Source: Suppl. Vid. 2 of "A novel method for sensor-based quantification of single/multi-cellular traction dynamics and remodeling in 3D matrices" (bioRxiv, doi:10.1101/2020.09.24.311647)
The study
The authors build a microfabricated PDMS sensor in which a droplet of cells and rat-tail collagen I sets between two grips to form a tiny 3D tissue. One grip is joined to a soft spring, whose displacement gives the force along the spring axis; the other is held by a stiff spring.

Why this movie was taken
It is the single-cell recording for NIH 3T3 mouse fibroblasts, untreated and unlabelled. It is a single-panel, greyscale transmitted-light view (phase contrast according to the figure legend) of the collagen tissue, with "Fixed grip" at left and "Sensing grip" at right. The force gauges are imaged away from the tissue, so force is not shown here. The paper describes one cell; a second bright object near the fixed grip in the first frame is not explained. Images are 5 min apart; the printed clock runs from 02:00 to 26:10 hrs. Scale bar 50 µm.

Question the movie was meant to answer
How does a single fibroblast behave in 3D collagen over about a day, and how do its shape and activity relate to the force measured separately?

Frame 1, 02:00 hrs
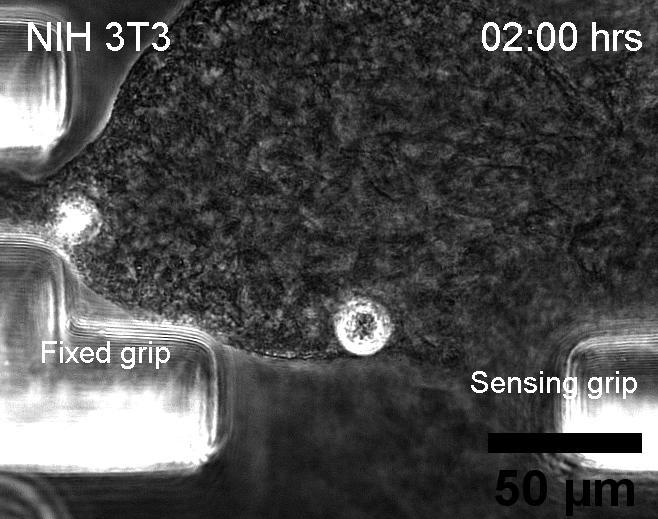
A single NIH 3T3 fibroblast sits in a small collagen I tissue strung between two grips, and it has not yet begun to work on the matrix. Fibroblasts in collagen normally bind fibrils through integrins such as α2β1, push out actin-driven protrusions, and pull with actomyosin. Fibrils carry that pull outward, and the tension they sustain feeds back on adhesion growth and cell shape. Here the stiff-sprung grip anchors one end while the soft-sprung sensing grip can yield, so the cell's pull along that axis can be measured. The movie therefore asks when the cell spreads, polarises and remodels its surroundings, although force itself is not visible here.

At 02:00 the fibroblast is still a sphere about 19 µm across, bright-rimmed because it is thick and refractile, and it shows no protrusions. It lies at the free edge of the gel between the grips, so collagen probably offers it anchorage mainly on one side. The surrounding matrix is a fine, mottled mesh with no fibrils visibly drawn toward the cell, consistent with little traction so far, though weak pulling cannot be excluded. A second bright, blurred body beside the fixed grip could be another rounded cell, dead or alive, or debris; if living, it could also load the gel.

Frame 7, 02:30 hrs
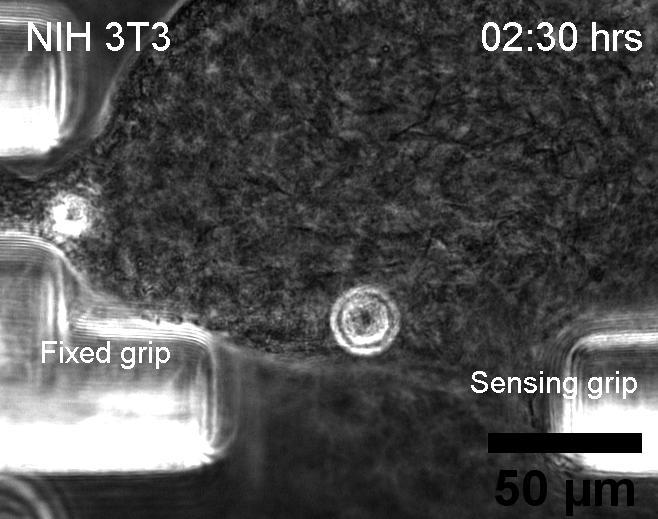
The fibroblast is still in its rounded, pre-spreading state half an hour on: no blunt or pointed protrusion breaks its outline, and it has not left its place at the gel edge. Its rim widens gradually into concentric rings, but the grip edges and collagen texture change along with it, so a drifting focal plane explains this better than swelling or a new cortical layer. The fibrils that now look crisper are probably also at a different depth. They do not converge on the cell, so there is no visible sign of traction.

A round cell can already hold integrin contacts and cortical myosin tension. What it seems to lack is sustained actin protrusion along fibrils, which would enlarge its adhesions and let it pull over a distance. Recovery from trypsin and suspension may account for the delay, though the frames cannot test that. The body by the fixed grip persists and now shows a darker centre, compatible with a rounded cell, but its identity and viability remain open.

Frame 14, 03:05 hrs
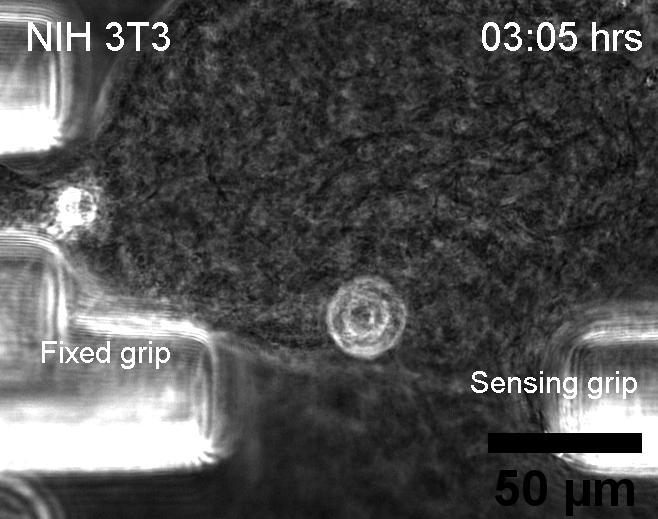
The fibroblast at the gel edge remains rounded and unpolarised just past three hours, with no protrusion and no collagen drawn toward it. Its rings keep spreading evenly while the grip edges and fibril pattern also soften, so continued focus drift explains the apparent enlargement better than cell spreading, which would normally flatten the cell or break its symmetry. It is probably still held round by cortical actomyosin, with adhesions too small or too local to organise the matrix visibly.

The body beside the fixed grip is the more changeable one. Its outline becomes lopsided and extends toward the grip by 02:40, then small irregular lumps appear on that side while its interior keeps rearranging. This makes a living cell more likely than inert debris: it may be blebbing or making early protrusions along nearby collagen. Defocus adds to the changing pattern, and a dying cell could also bleb, so its health, and any load it places on the gel, remain unresolved.

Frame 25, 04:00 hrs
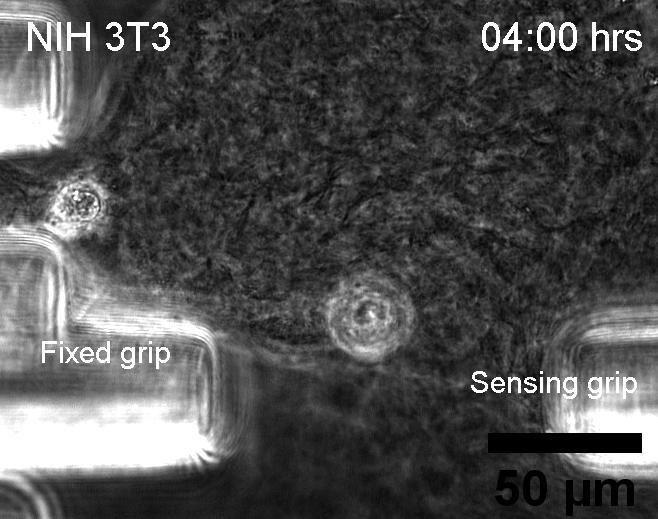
The fibroblast at the gel edge is still waiting at four hours: it keeps its place and rounded form, sends no process into the collagen and draws no fibrils toward itself. Its halo has become broader, fainter and slightly uneven on the side facing the sensing grip, but this builds up gradually as the grip edges and fibril texture also change. Further defocus is therefore likelier than a first lamella, although thin protrusions above or below the focal plane could be missed. Cortical tension probably still outweighs actin-driven spreading.

The body beside the fixed grip now looks more clearly like a cell, with a granular interior inside a rounded boundary and an irregular fringe on the grip side. Its detail sharpens as the other cell blurs, suggesting that the two lie at different depths. That weakens my earlier reading of its changing lumps as activity, because none has grown into a sustained protrusion and much of the change could be focus. Its viability remains unsettled.

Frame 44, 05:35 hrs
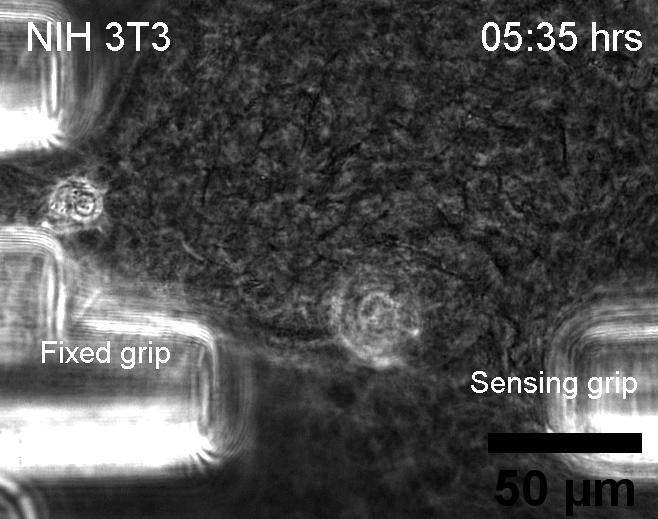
The fibroblast at the gel edge may be starting to break its long-held symmetry. Its concentric rings persist until about 05:05, then within half an hour become uneven: the centre loses its single bright point, brighter patches appear on the gel-edge side and the side facing the sensing grip, and the whole pattern shifts about 2-3 µm toward that grip. Steady focus drift explains such a lopsided, fairly abrupt change less well than it explained the earlier broadening. Local blebbing or first actin protrusions are plausible, but defocus hides the membrane, and no process extends and no fibrils gather, so spreading is not established.

The body beside the fixed grip now looks much more like an intact cell: a round inner compartment with a dark spot, probably nucleus and nucleolus though a vacuole is possible, and short spikes that persist from about 04:50 on. These may be filopodia or retraction fibres gripping collagen. They weaken my view that its fringe was mostly focus, but it stays rounded and in place.

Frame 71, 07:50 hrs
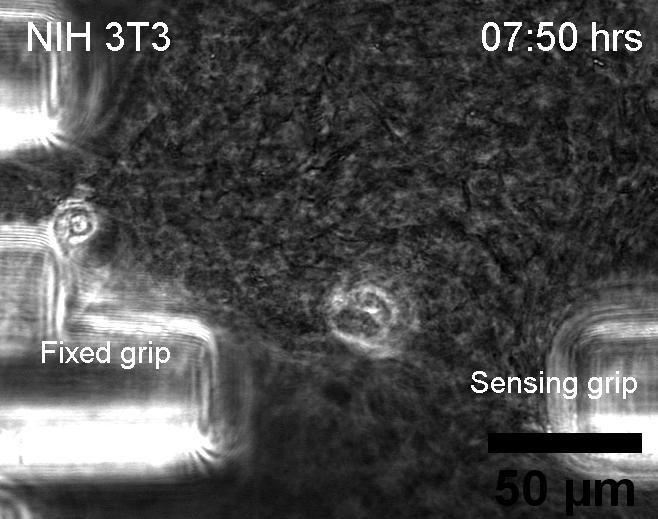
The cell beside the fixed grip gives up its irregular, spiky hold on the collagen and becomes a smooth, compact sphere. Between 06:00 and 06:40 it shifts about 7 µm to the grip corner, shrinks from about 18 to 14 µm and loses its fringe, leaving a faint remnant on its former side. It then stays put while its interior keeps changing. Cortical actomyosin contraction with loss of collagen adhesions, while a grip-side attachment held, could do this. Shrinkage before death is also possible; mitotic rounding is less supported, as no division follows by 07:50.

The fibroblast at the gel edge changes later. Its centre brightens from about 07:05, then by 07:50 it shows a sharper, uneven outline and asymmetric interior, displaced slightly toward the fixed grip. The collagen texture changes too, so refocusing contributes, but cortical activity is plausible. This reversal weakens my earlier suggestion of shape change toward the sensing grip. No sustained protrusion or gathered fibrils yet indicate spreading.

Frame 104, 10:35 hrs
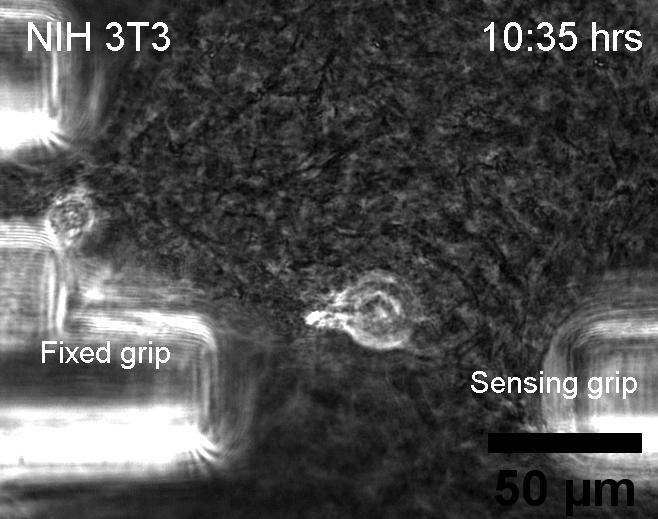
The fibroblast at the gel edge finally breaks symmetry, sends processes into the collagen toward the fixed grip and starts to load the matrix. A small point appears there by 08:20 and advances about 5 µm by 09:10. By 09:40 there are two or three parallel processes, which by 10:35 have given way to one thick, lumpy protrusion reaching roughly 12 µm from the body. This persistence and direction go beyond focus drift and support cortical activity at 07:50.

Actin polymerisation probably drives the extension, with integrin adhesions stabilising the process that survives. After 09:10 the tip barely advances while the body compacts and recentres a few µm toward the sensing grip, so the tip may be anchored in collagen. Collagen between the cell and the fixed grip moves about 1 µm toward the cell relative to distant gel. From about 10:00 the sensing grip, steady since 05:00, shifts roughly 0.6 µm toward the fixed grip. Together these are the first sign of traction. A faint spike on the opposite side hints at a second pole.

The cell beside the fixed grip stays round and turns dimmer and granular, without respreading. Decline is plausible, but focus may contribute.

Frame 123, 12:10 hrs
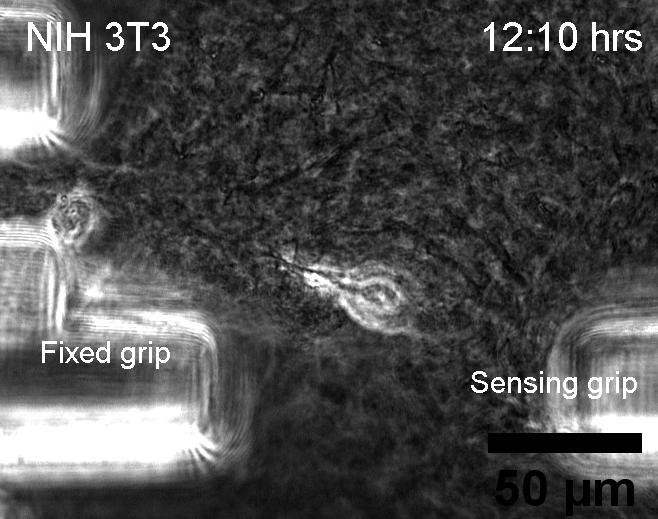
The fibroblast abandons its first protrusion, briefly lets go of the sensor, and builds a longer process aimed deeper into the collagen. The lumpy process narrows by 10:50 and thins by 11:05; by 11:20 it is lost among a fan of short processes on the side facing the fixed grip and the gel interior. The sensing grip moves back about 0.7 µm to its resting position by about 11:30, as expected if the pull fell when that process was lost. By 11:55 one tapered process dominates, and at 12:10 its tip lies about 35 µm from the body centre, against about 23 µm at 10:35. This corrects my suggestion that the first process was the stabilised survivor. Trial extension followed by selective adhesion is likely, with collagen giving firmer anchorage inside the gel than at its free edge.

From about 11:05 the body shifts roughly 5 µm into the gel and becomes teardrop-shaped, and collagen close to it moves the same way by 1-2 µm, more than the distant gel. Actomyosin is probably pulling the body toward the new anchorage and carrying matrix with it. A dark line runs along the process and just past its tip, perhaps an aligned fibril or part of the process.

The cell beside the fixed grip stays rounded.

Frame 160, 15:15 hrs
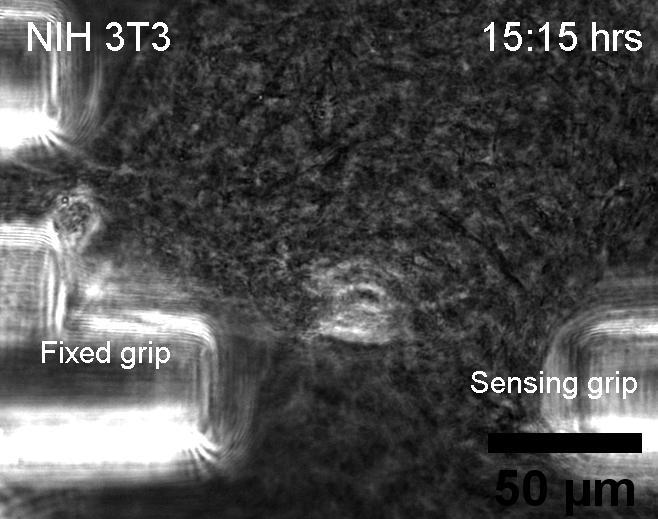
The fibroblast drives its second protrusion a little further and pulls on the sensor again, then loses it and returns to a compact form, so this polarity was also temporary. The process is longest at 12:40, about 38 µm from the body centre. From about 12:25 a thin line also leaves the body along the free edge toward the sensing grip, reaching about 30 µm by 13:30, so the cell is probably anchored at both ends. While it is, from about 12:35 to 14:05, the sensing grip sits roughly 0.7 µm closer to the fixed grip than at 12:00.

By 13:10 the main process is shorter and split into two thin strands, only a fine line remains at 13:40, and by 14:15 neither process is continuous. The sensing grip is back at rest by about 14:30, so axial tension fell as the anchorages were lost. Weakening tip adhesions with actomyosin retraction could explain this, although an abrupt focus change around 14:05 may hide part of the process. The dark line along it lasts until that focus change, so it could be collagen or cell.

Meanwhile the body broadens along the free edge and develops a flat margin there from 13:10, probably by resettling against the boundary. A faint new streak appears toward the sensing grip. Collagen toward the fixed grip keeps its shift of about 1.5 µm, so the matrix does not fully recoil.

The cell beside the fixed grip remains rounded.

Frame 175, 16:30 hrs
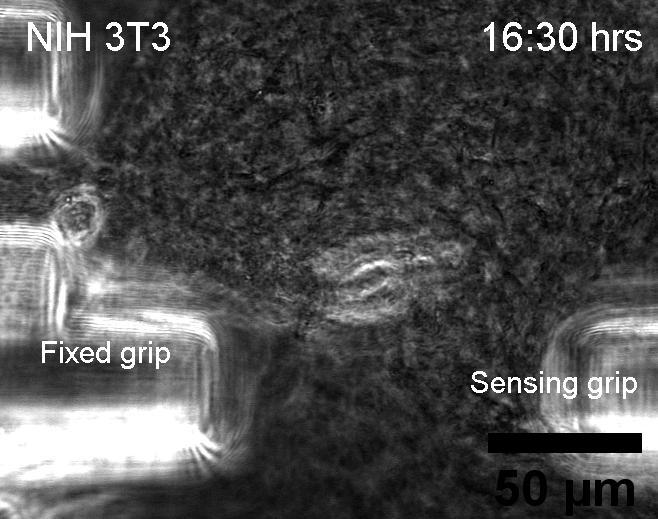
The fibroblast repolarises and pulls collagen inward from both sides: after two failed extensions toward the fixed grip, it builds a process toward the sensing grip. Until about 15:50 it stays blunt on that side, with only a short spike at its corner facing the fixed grip. A faint bulge appears on its gel-interior side at 16:05, a slender extension is recognisable by 16:20, and at 16:30 its beaded tip lies about 31 µm from the body centre. The streak noted at 15:15 lay closer to the free edge, so it was probably not this process's precursor. Such rapid appearance fits actin-driven extension along collagen, though some of the process may have entered focus.

The body also moves about 7 µm into the gel and elongates. More than half of that shift precedes the visible process, so the new tip's pull alone is unlikely to explain it. Collagen on the fixed-grip side moves about 1.3 µm toward the cell while collagen on the sensing side moves about 0.8 µm the opposite way, also toward it. This convergence is good evidence of traction through adhesions at both ends, some of them unseen. The cell beside the fixed grip is carried about 1 µm along with the collagen. The sensing grip itself moves less than half a micrometre, close to what can be resolved. The spike facing the fixed grip fades, consistent with rear release.

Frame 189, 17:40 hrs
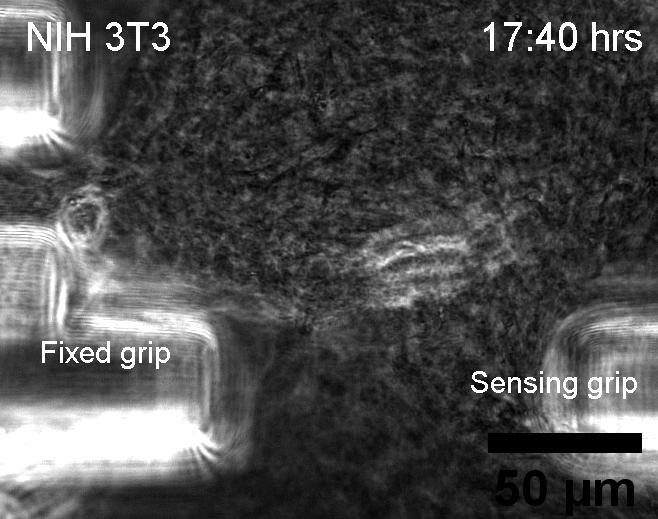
The fibroblast now moves its whole body into the process it extended toward the sensing grip, so this polarity, unlike the previous two, leads to migration. The leading margin hardly moves while the slender process broadens and the body slides into it, its centre advancing about 16 µm by 17:40. The rear lags until about 17:00, then follows by a similar distance. Adhesions at the front probably hold while actomyosin pulls the body forward and rear adhesions release.

Ahead of this margin, faint branched projections appear from about 17:15-17:30 and by 17:40 reach roughly 35 µm from the body centre, angled into the gel. They suggest a new round of actin-driven extension, though some could be collagen fibrils becoming more visible.

The cell loads the tissue as it advances. The sensing grip moves about 0.7 µm toward the fixed grip between 17:00 and 17:30. Collagen behind the cell is dragged about 1 µm further after it, and the free edge there is drawn about 4 µm into the gel compared with 15:15. Fine streaks along that edge become more distinct, so collagen aligned by tension is likely, although retraction fibres could contribute. The cell beside the fixed grip stays rounded but is carried about 1 µm with the matrix.

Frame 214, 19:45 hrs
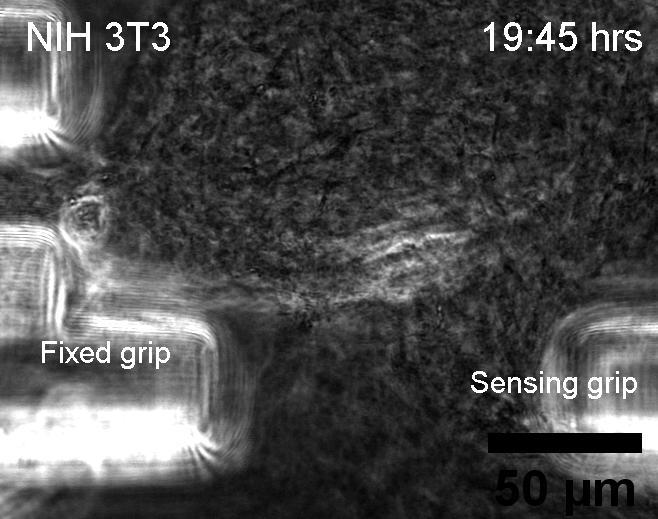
The fibroblast pauses its migration and turns from a front-led cell into a more stretched, two-ended one that keeps the sensor loaded. Its body stays within a few µm of its 17:40 place. The projections toward the sensing grip look longest around 18:20, reaching roughly 45 µm from the body centre as a faint streak, then become patchy, so the front does not pull the cell onward as it did before. Until about 19:05 the body is a broad oval; by 19:45 it is more spindle-like, with fine streaks running from it toward the fixed grip.

Throughout, the sensing grip stays about 0.7-1.1 µm closer to the fixed grip than at rest. One streak along the free edge becomes straighter and more continuous from about 18:20 as that edge is drawn another 3-4 µm into the gel. It is probably collagen pulled taut between cell and fixed grip, perhaps with a rear process on it. Adhesions at both ends resisting actomyosin tension would explain a body that stalls and elongates while still pulling. Collagen toward the fixed grip now lies about 4.5 µm closer to the cell than in the rounded phase, relative to distant gel, with little added since 17:40. The cell beside the fixed grip remains rounded.

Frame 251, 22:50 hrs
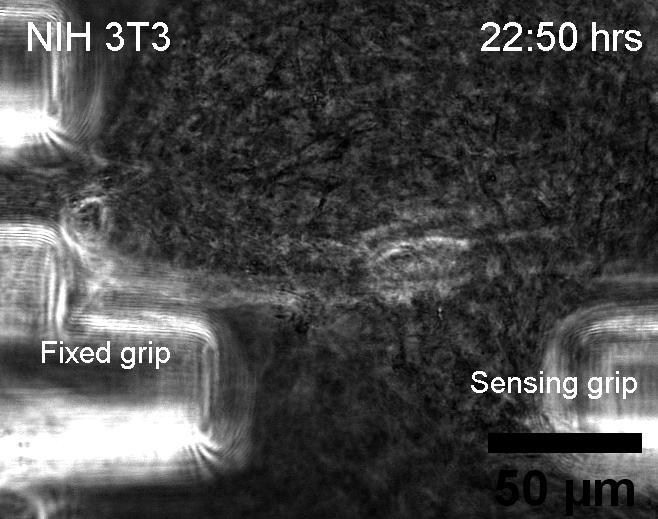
The fibroblast holds its ground but pulls hardest here, keeping the two-ended state it reached by 19:45 while remodelling its processes instead of migrating. Its centre stays within a few µm and its body alternates in form: a fuller oval at 20:15-20:45, a streaky spindle from 21:20 to 22:20, then an oval with a clearer curved upper margin at 22:50. A tapered process toward the fixed grip is most distinct at 20:45, reaching about 40 µm from the body centre, then breaks into fainter streaks. By 22:50 a thin line extends toward the sensing grip, nearly 50 µm from the centre, probably a renewed slender process, though an aligned fibril would look similar.

The sensing grip moves inward to about 1.5 µm from rest between roughly 20:35 and 21:45, then relaxes to about 0.4 µm by 22:50. The peak begins when the fixed-grip process is clearest, so opposing adhesions probably let actomyosin load the collagen without moving the cell. Load and outline are not matched closely, since the spindle form outlasts the peak. Streaks along the free edge toward the fixed grip persist as the grip relaxes, and collagen there stays about 5 µm displaced, which supports lasting rearrangement. The cell beside the fixed grip keeps its rounded outline.

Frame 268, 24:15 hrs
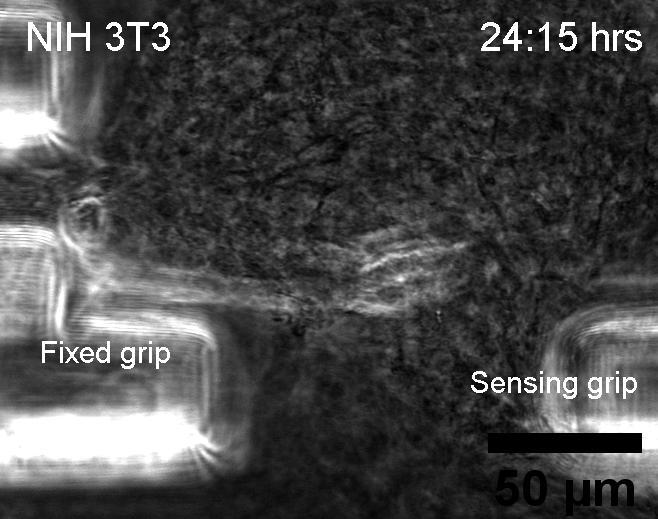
The fibroblast gives up its renewed reach toward the sensing grip and keeps its connections toward the fixed grip, so its two-ended state becomes lopsided. The slender line toward the sensing grip is already fainter at 23:05 and is no longer continuous by 23:30. That transience fits a retracted cell process better than a stably aligned fibril, though loss of focus could also hide it.

The body remains a streaky oval in almost the same place until about 24:00. By 24:15 it is more angular, with oblique internal streaks, and its centre lies roughly 3-4 µm closer to the fixed grip. Release of the sensing-side adhesions would leave actomyosin pulling mainly against the opposite anchorage. The sensor fits this reading: the sensing grip is only about 0.4 µm inward between 23:00 and 24:00, and is moving back toward rest. The streaks along the free edge toward the fixed grip persist, and collagen on that side recoils by less than 1 µm, so its rearrangement largely outlasts the load.

The cell beside the fixed grip is unchanged.

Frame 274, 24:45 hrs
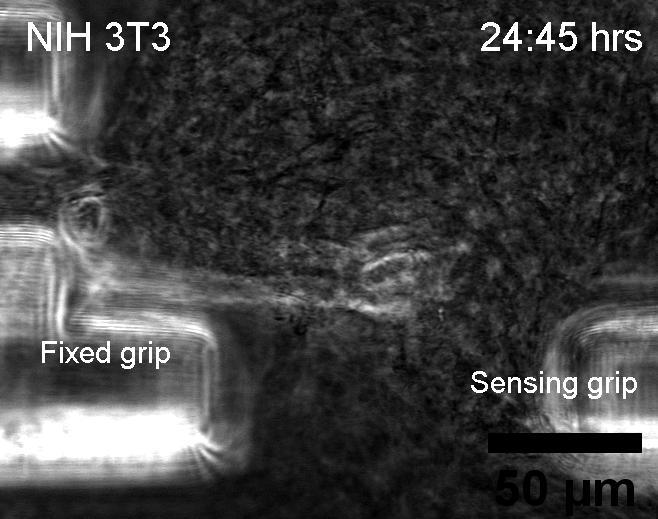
The fibroblast continues to withdraw from the sensing-grip side and strengthens its link toward the fixed grip, so the lopsidedness seen at 24:15 deepens. Its pointed sensing-side corner fades from about 24:30. By 24:45 the body is a more compact oval, with that margin roughly 10 µm further back and only a faint speck left where the tip was. The centre moves just a few µm, so this is mainly loss of the front, probably adhesion release and actomyosin retraction, rather than migration. The sensing grip is now back at its resting position, as expected if little pull still reaches it.

On the opposite side, a bright strand along the free edge now bridges the gap between the body and the streaks running to the fixed grip. The join becomes clear mainly in the last five minutes, so a rear process extending or thickening along already aligned collagen is plausible, but a fibril bundle pulled taut or coming into focus would look similar. The rounded cell beside the fixed grip is unchanged.

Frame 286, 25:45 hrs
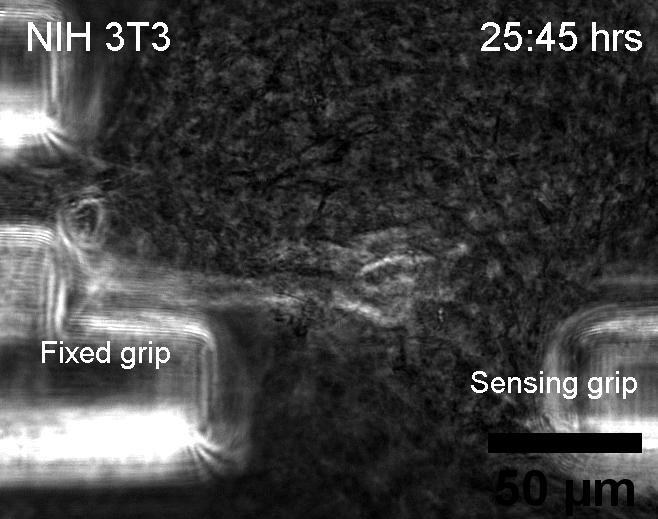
The fibroblast stays in place and tests both ends in turn, without committing to either. Its link toward the fixed grip peaks first: by 25:05 the strand from its free-edge margin is longer and nearly continuous, but it then breaks into patches, and by 25:45 a gap separates it from the body. The sensing-side end re-extends meanwhile. Around 25:15-25:25 the body's inner margin straightens into a point that reconnects with the speck left there, about 25 µm from the centre, before the body rounds up again by 25:45.

The withdrawal I described at 24:45 was therefore neither steady nor complete, and the strengthened fixed-grip link did not last. The persistent speck may be a residual adhesion or a matrix feature that the process reuses. Repeated actin extension and actomyosin retraction along established tracks is plausible, although focus flicker could contribute to the gaps.

Dark fibrils in the gel interior and both grips hold position, so no new collagen displacement is visible. The rounded cell beside the fixed grip is unchanged.

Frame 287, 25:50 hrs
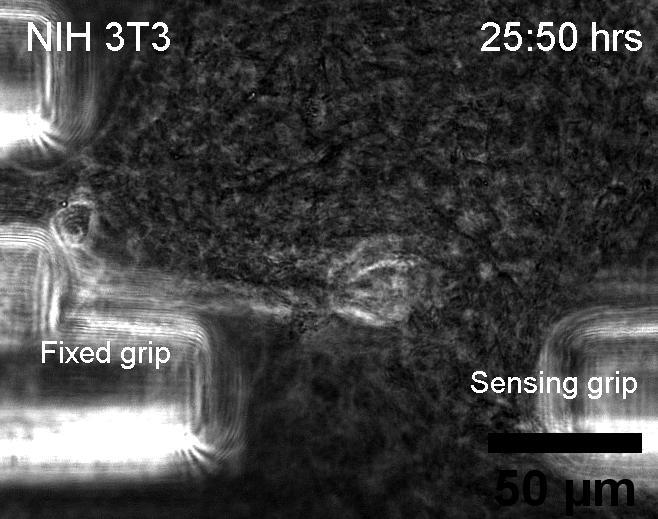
The fibroblast does not measurably move or repolarise in these five minutes. Its body shifts about 2 µm toward the fixed grip, but both grips, the neighbouring cell and the gel's dark fibrils shift by a similar amount while their texture changes, so a jump in stage position and focus explains this better than migration or traction.

In the new plane the fibroblast appears as a fuller oval about 30 µm long, with streaks curving inside a faint outer margin. These could be cytoplasmic edges or the boundary of the nucleus. The body may therefore be deeper and rounder than the open, spindle-like outlines suggested, and some of the rounding I described at 25:45 may have been focus. The speck on the sensing side is no longer distinct, but it could simply be out of plane, so retraction is not shown. Streaks along the free edge toward the fixed grip survive the focus change, still separated from the body by a patchy gap. That supports a real aligned structure, either collagen or a residual process.

